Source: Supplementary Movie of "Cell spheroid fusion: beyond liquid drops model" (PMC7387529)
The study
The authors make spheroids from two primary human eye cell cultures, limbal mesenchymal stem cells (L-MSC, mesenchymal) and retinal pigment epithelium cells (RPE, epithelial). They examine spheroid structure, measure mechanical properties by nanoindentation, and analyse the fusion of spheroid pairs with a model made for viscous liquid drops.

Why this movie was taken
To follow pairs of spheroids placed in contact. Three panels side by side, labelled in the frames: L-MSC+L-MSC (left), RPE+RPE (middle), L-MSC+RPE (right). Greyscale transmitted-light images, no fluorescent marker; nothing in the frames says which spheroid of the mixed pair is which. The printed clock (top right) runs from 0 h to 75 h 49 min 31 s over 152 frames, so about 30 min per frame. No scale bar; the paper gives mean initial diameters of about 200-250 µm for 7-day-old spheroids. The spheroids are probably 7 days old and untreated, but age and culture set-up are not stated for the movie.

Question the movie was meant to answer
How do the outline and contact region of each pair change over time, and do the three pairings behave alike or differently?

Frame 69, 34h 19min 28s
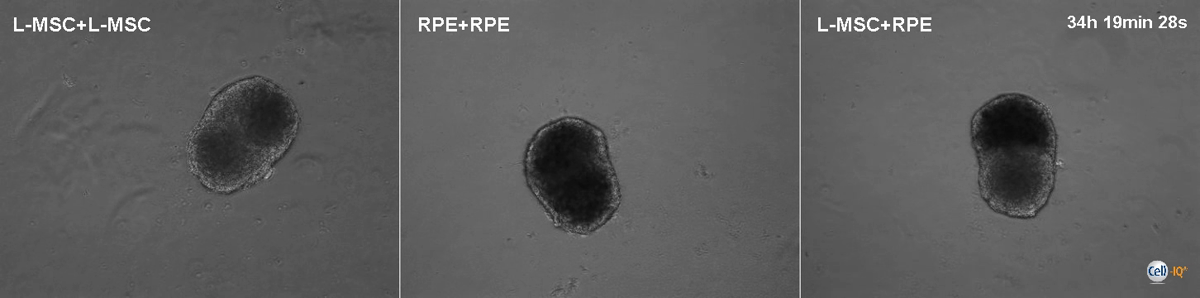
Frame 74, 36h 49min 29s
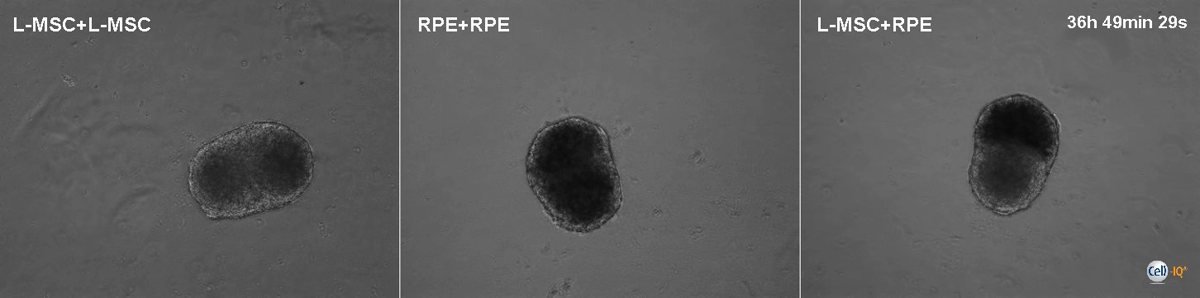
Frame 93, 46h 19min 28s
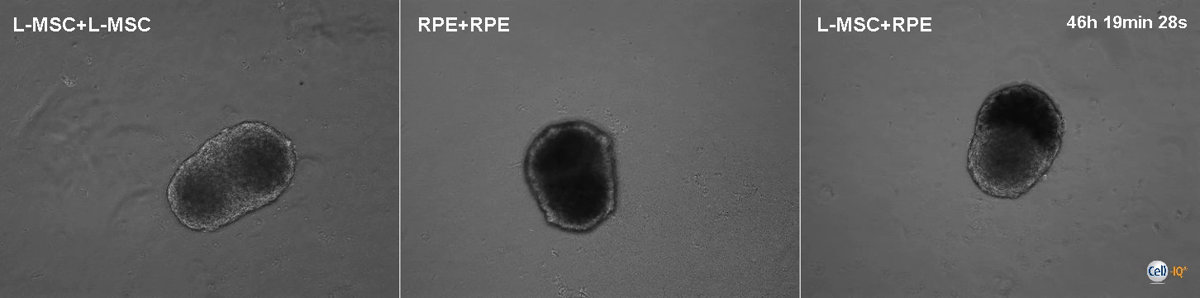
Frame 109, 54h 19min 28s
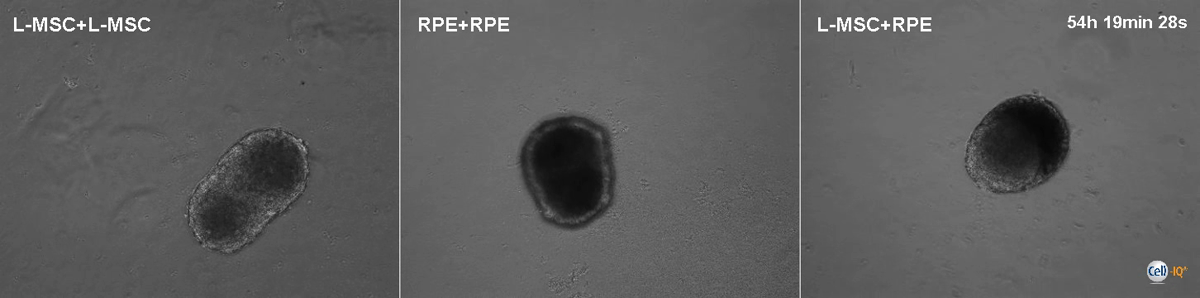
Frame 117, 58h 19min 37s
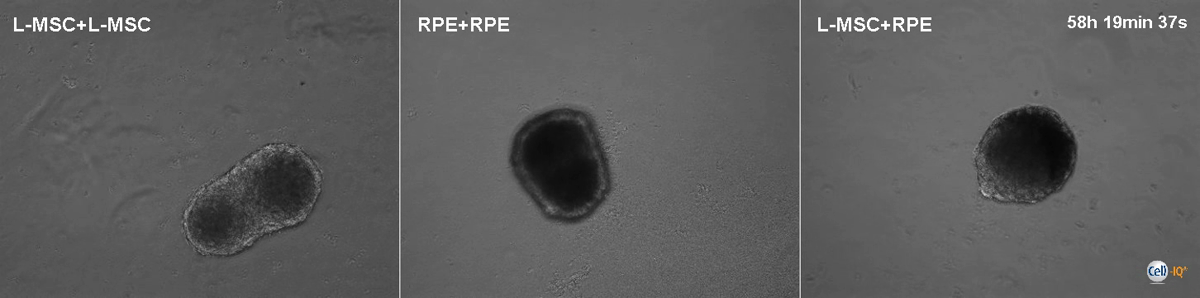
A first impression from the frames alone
L-MSC pair closes to a smooth oval, then re-lengthens with separating cores for about 30 h. Seen: a smooth oval at about 28-32 h becomes a longer, narrower body with a waist again by 58-60 h, and the dense centres move apart. Known: a passive viscous drop relaxes monotonically and does not un-fuse. Inference: elastic stress stored in stiff cores may recoil, the outer layer may lose tension or spread, or surface cells may pull outward. The smooth oval may partly have been a tilted view, but tilt alone does not explain the narrowing of a round-sectioned body. The third dimension is unseen.

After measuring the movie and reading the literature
Fused stem-cell pair appears to lengthen again
In the one filmed pair, two merging balls of human eye stem cells looked shorter until about 30 hours, longer until about 60 hours and then shorter again, but a flat movie cannot fully separate a real change of shape from a slow turn in depth.

The test that matters most cannot be run: this is one pair filmed in two dimensions, and a further check went partly against a real change of shape. A rigid body only 10% deeper than wide, rolled by 90 degrees and tilted by 40, reproduces the oval to within 5%. What follows is therefore a measured change in projection, in 1 of 1 L-MSC pair.

When two spheroids fuse, a liquid-drop picture predicts steady rounding. This pair starts that way. Its dense centres come from about 85 px apart to 56 px at ~27.5 h. The outline then lengthens from 130 to about 158 px and narrows from 98 to 90 px, and the centres part to ~76 px at ~58 h. From ~62 h all of this reverses, the centres returning to ~62 px. Three methods agree on fall, rise and fall. The first reader missed the second reversal and overstated the waist: a shallow notch was already there in the oval.

Could the pair have turned in depth? If its cross-section is round, no: a tilted copy of the long shape is too narrow and too small. If it is slightly non-round, yes, as far as silhouettes go. That reading needs a true volume about 10% larger than measured, a different depth ratio late in the movie, and a tilt held for hours on a supporting surface. Focus does not settle it: ends are balanced in the oval and from f97, unequal at f73-80, and in the oval the middle is sharper than the ends. Interior texture failed its control. Zoom change is excluded.

I put a real, active shape change slightly ahead (~40%) of a view effect (~37%). Its cause is untested. A contractile outer layer, as found in fibroblast spheroids, and moving surface cells are plausible; the pair does turn and carries a moving lump. A single elastic recoil does not explain the second shortening. The RPE and mixed pairs, one each, show no sustained rebound in their usable frames, but the mixed outline lengthens when it tumbles.

The authors mention elongated intermediates and slow remodelling, plot the neck only to 24 h, show another pair as a compact oval at 48 h and draw a one-way path to a sphere. The nearest opened paper describes doublets that stall as ovals; re-lengthening followed by shortening was not found there or elsewhere in what I read. It is a lead for 3D imaging of replicate pairs, not an established behaviour.

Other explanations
1. Changing 3D view: tilt plus roll of a slightly non-round rigid pair, ~37%. For: fits silhouettes within 1.5-5.5%; fast turn at 33-35 h and unequal end focus at f73-80; middle sharper than ends in the oval; the mixed pair visibly tumbles in the same set-up and its outline lengthens as it does. Against: needs a ~10% larger true volume, differing depth ratios and a long-held tilt; round-section tilt alone fails.
2. One-way elastic recoil of stiff cores (first reader's leading idea), ~10%. For: cores stay distinct; power-law exponent ~0.17 in 1 s indentation. Against: ~30 h, no visible release, and the cores approach again later.
3. Side lump widening and smoothing the oval, then spreading, as main cause, ~7%. For: lump visible f40-65, gone by f73. Against: core spacing also rises, and for ~22 h after the lump has gone.
4. Growth, swelling or medium change, ~4%. For: projected area rises ~9%. Against: apparent volume nearly flat in f61-118 (weak drift, rho 0.31); other panels do not lengthen at the same time.
5. Attachment or spreading on the dish, ~2%. Against: the pair keeps moving and turning.

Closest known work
Nearest: PMC9461702 (opened in passages): free-floating periosteal cell doublets tracked automatically; mature ones stall as ovals, and area can rise again in immature ones (attributed to growth/ECM). Same: stalled fusion. Differs: one-way exponential fit, no core separation or re-lengthening in the passages read. 
PMC7387529 (source, opened): same movie; matrix-slowed fusion with elongated intermediates; no reversal described.
PMC6728998 (opened in passages): aggregate rounding in successive relaxation cycles with changing migration; each cycle still decays towards round.
PMC6329783 (opened in passages): contractile tension skin in fibroblast spheroids; mechanism lead only.
PMC11892564 (opened in passages): review, repeats the source's fusion-rate result.
PMC2912296 and PMC10189430: search results only, not opened. Arrested-coalescence papers recalled from memory were searched for and not found, so not tested.
Left as new, if real: a fused pair whose length and core spacing rise again and then fall.

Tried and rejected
Loose mask took in debris; replaced. Core spacing differs in absolute value between methods but always falls, rises and falls. Optical density too noisy (3,500-4,570) to test tilt. RPE masks after ~f90 include blur and debris; not used. Mixed panel as a tilt control: apparent volume 5.61 (f91), 5.26 (f121), 6.29 (f127) as it turns, but rounding is mixed in. My first version treated the round-section tilt test as rejecting a view change; the non-round test withdrew that. Texture persistence failed its own control. Spearman p values are not used because frames are serially correlated. Rejected: zoom change, rigid tilt of a round-section body. Not runnable here: 3D imaging, replicate L-MSC pairs, contractility block.

